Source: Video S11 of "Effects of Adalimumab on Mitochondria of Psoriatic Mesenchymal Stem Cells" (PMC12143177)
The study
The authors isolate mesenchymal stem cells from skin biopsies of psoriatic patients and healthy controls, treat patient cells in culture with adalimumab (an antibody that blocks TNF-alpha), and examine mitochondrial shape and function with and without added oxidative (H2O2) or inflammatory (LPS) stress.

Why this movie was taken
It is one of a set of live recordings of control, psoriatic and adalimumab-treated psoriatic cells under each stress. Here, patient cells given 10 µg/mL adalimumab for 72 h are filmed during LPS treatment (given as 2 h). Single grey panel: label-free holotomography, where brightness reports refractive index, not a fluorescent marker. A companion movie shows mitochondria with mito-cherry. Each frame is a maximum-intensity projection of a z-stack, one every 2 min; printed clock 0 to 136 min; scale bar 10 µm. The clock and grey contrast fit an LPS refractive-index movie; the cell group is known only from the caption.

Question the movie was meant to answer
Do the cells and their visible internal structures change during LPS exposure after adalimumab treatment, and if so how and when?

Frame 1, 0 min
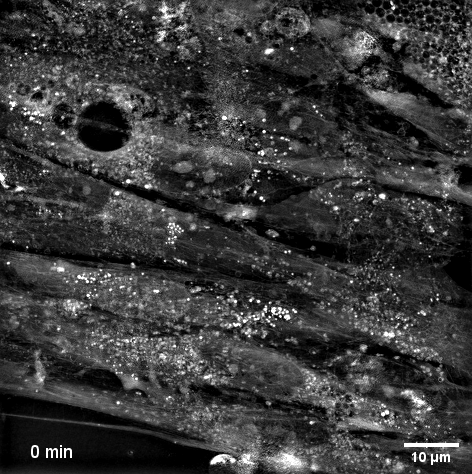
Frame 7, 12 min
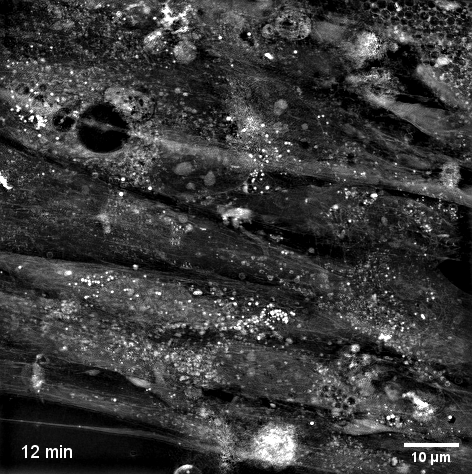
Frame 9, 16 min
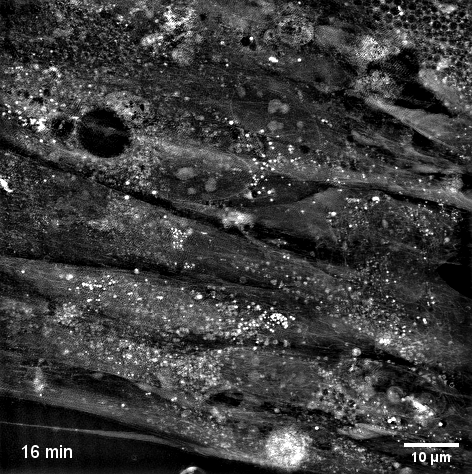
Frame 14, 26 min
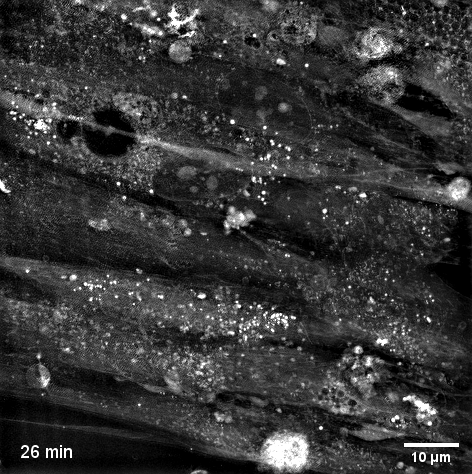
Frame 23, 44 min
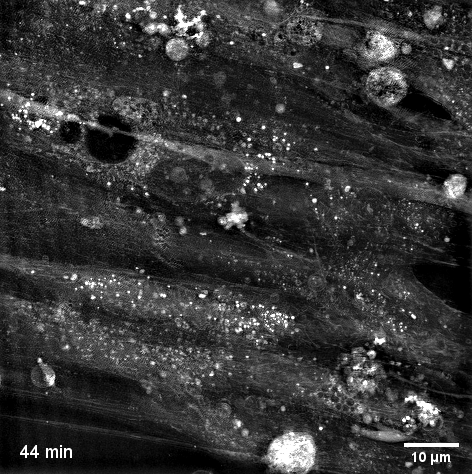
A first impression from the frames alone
Neighbouring cells seem to slide past each other in alternating directions along one shared axis. Seen: the vacuoles, nucleoli and upper clump shift several micrometres one way. The droplet cluster, the lower-right aggregate and a round body in the second nucleus shift about 3-4 µm the other way. The rounded body at the lower margin again moves with the first group, by roughly 9 µm (rough estimates by eye). Stage drift cannot produce opposite directions. Established: crowded elongated cells can behave as an active nematic with antiparallel streams. Inference: the layer may be shearing in lanes, which would load adhesions and set up the later releases. The notes saw two opposed cells but not a multi-lane pattern.

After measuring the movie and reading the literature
Cells slide oppositely while one neighbour shortens
In the one field filmed, the contents of neighbouring parallel stem cells do move several micrometres in opposite directions along their long axis, but one supposed sliding lane is a single cell whose mitochondria and droplets draw in from both ends, and regular alternating lanes are not shown.

What is missing comes first: there is no untreated movie, no membrane, nuclear or force label, no myosin inhibition and only one field. Causes are therefore untested.

Long stem cells lie side by side along one axis, and their neighbouring contents do shift in opposite directions. Tracked patches (178 of 720 usable) spread 5.06 µm along the axis and 1.26 µm across it. Of six regions measured, three moved right by about 6 µm and three left by 6 to 10 µm. A common stage jump does not explain this, and synthetic opposing shifts were recovered with the right sign in 12 of 12 tracks.

The interpretation, a layer shearing in alternating lanes, is only partly right. Some bodies pass each other: the right-middle cell retreats left beside the vacuole-bearing cell, and the gap at its end grows 1.6 to 2.8-fold depending on threshold. But the droplet-rich 'lane' has an independent witness. The companion mito-cherry movie shows that it is one cell, whose mitochondrial span falls from 52.4 to 42.4 µm, by 19-25% at five thresholds. Displacement changes sign along it at 38.3 µm in fluorescence and 38.0 µm in refractive index. Its droplets move left because they lie on the right half.

Several measurements limit this. The ends draw in one after the other, not together, and the left end partly re-extends after 96 min. This is 1 of 1 labelled cell, and its outline was not labelled. Only 4 of the 6 other regions converge. The vacuole moves 11 µm but nearby nucleoli about 4, and the lower-right aggregate reverses.

Lanes do not alternate regularly. The long-range anticorrelation across the layer also appears in S5 and S9, so it is not special to this movie. S5, without adalimumab, moves both ways; S9 moves mainly one way in camera coordinates yet still slips internally once its median motion is removed. S7 and S3 gave too few tracks.

I favour ordinary independent motility with end retraction, at about 70%. A contraction triggered by LPS or imaging stays possible at 15%: strain is fastest at 48-96 min. The paper discusses no cell movement; Figures 2, 3 and 4 were opened, and Figure 2a shows this field's end states without comment. The nearest opened result is antiparallel streams in grooved endothelium, at far larger scale. What is left as new is the cell type and one converging cell. 'Loading adhesions for later releases' is untested.

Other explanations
1. Organised antiparallel streams of an active nematic, about 12%. For: common axis, both signs, sign change between the vacuole cell and the right-middle cell. Against: across-axis correlation +0.38 at 5-10 µm, -0.03 at 10-20, +0.08 at 20-35, -0.39 at 35-60, not a regular alternation. The -0.39 is not evidence for streams, because the median-removed S9 (-0.46) and S5 (-0.29) give it too. One field is narrower than a published stream (100-150 µm), so this test cannot exclude large streams.
2. LPS- or imaging-triggered contraction of the layer, about 15%. For: shortening of the labelled cell, fastest at 48-96 min (RI strain -0.027, -0.079, -0.031 over 0-48, 48-96, 96-136 min); gap opening; along-axis correlation reverses to -0.17 at 30-60 µm here but is +0.11 in S9 and +0.21 in S5. Against: 1 cell, not all regions converge, no untreated or second LPS movie that could be tracked. Not excluded.
3. Only organelles and surface debris moving over still cells, about 3% as the whole story. For: the vacuole outruns nearby nucleoli (+11.0 against +4.3 µm); rounded bodies may lie on top. Against: cell body and gap edge move; a whole mitochondrial network moves coherently.
4. Drift, focus or projection artefact, under 1%: it cannot give opposite signs, and fluorescence agrees.

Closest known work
Nearest opened: PMC9120158, periodic antiparallel streams in endothelial monolayers on microgrooves. Same: opposite motion along one axis. Different: 100-150 µm streams of many cells over 24 h, needing cell-cell contacts, absent on flat substrates. PMC10019763 (opened): myoblasts as a contractile active nematic; stacked layers move antiparallel and isolated cells move along their long axis; different in giving perpendicular bilayers at defects. PMC11923915 (abstract in a check, searched passages gave no match): neural progenitors travel back and forth without head or tail. PMC6863396 (abstract only): rear retraction in migrating cells. Left as new: only the cell type and treatment, and a two-ended inward displacement measured in one labelled cell of one field.

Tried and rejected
Stage drift as source of the opposition: rejected. Regular alternation of lanes: pair correlation with permutation null, not supported; the long-range negative correlation was rejected as specific evidence because S5 and S9 show it too. Droplet cluster as a sliding lane: rejected, it lies in the labelled converging cell. Simultaneous shortening from both ends: came out against; the ends retract in sequence and the left end partly re-extends. My earlier statement that shortening has no change of rate was wrong; it is fastest at 48-96 min. Convergence in every region: came out against (4 of 6 negative slopes). First dense tracking run returned nothing and was repeated on a coarser grid. Vacuole patch track replaced by segmentation. Lower-left cell-edge height too noisy.

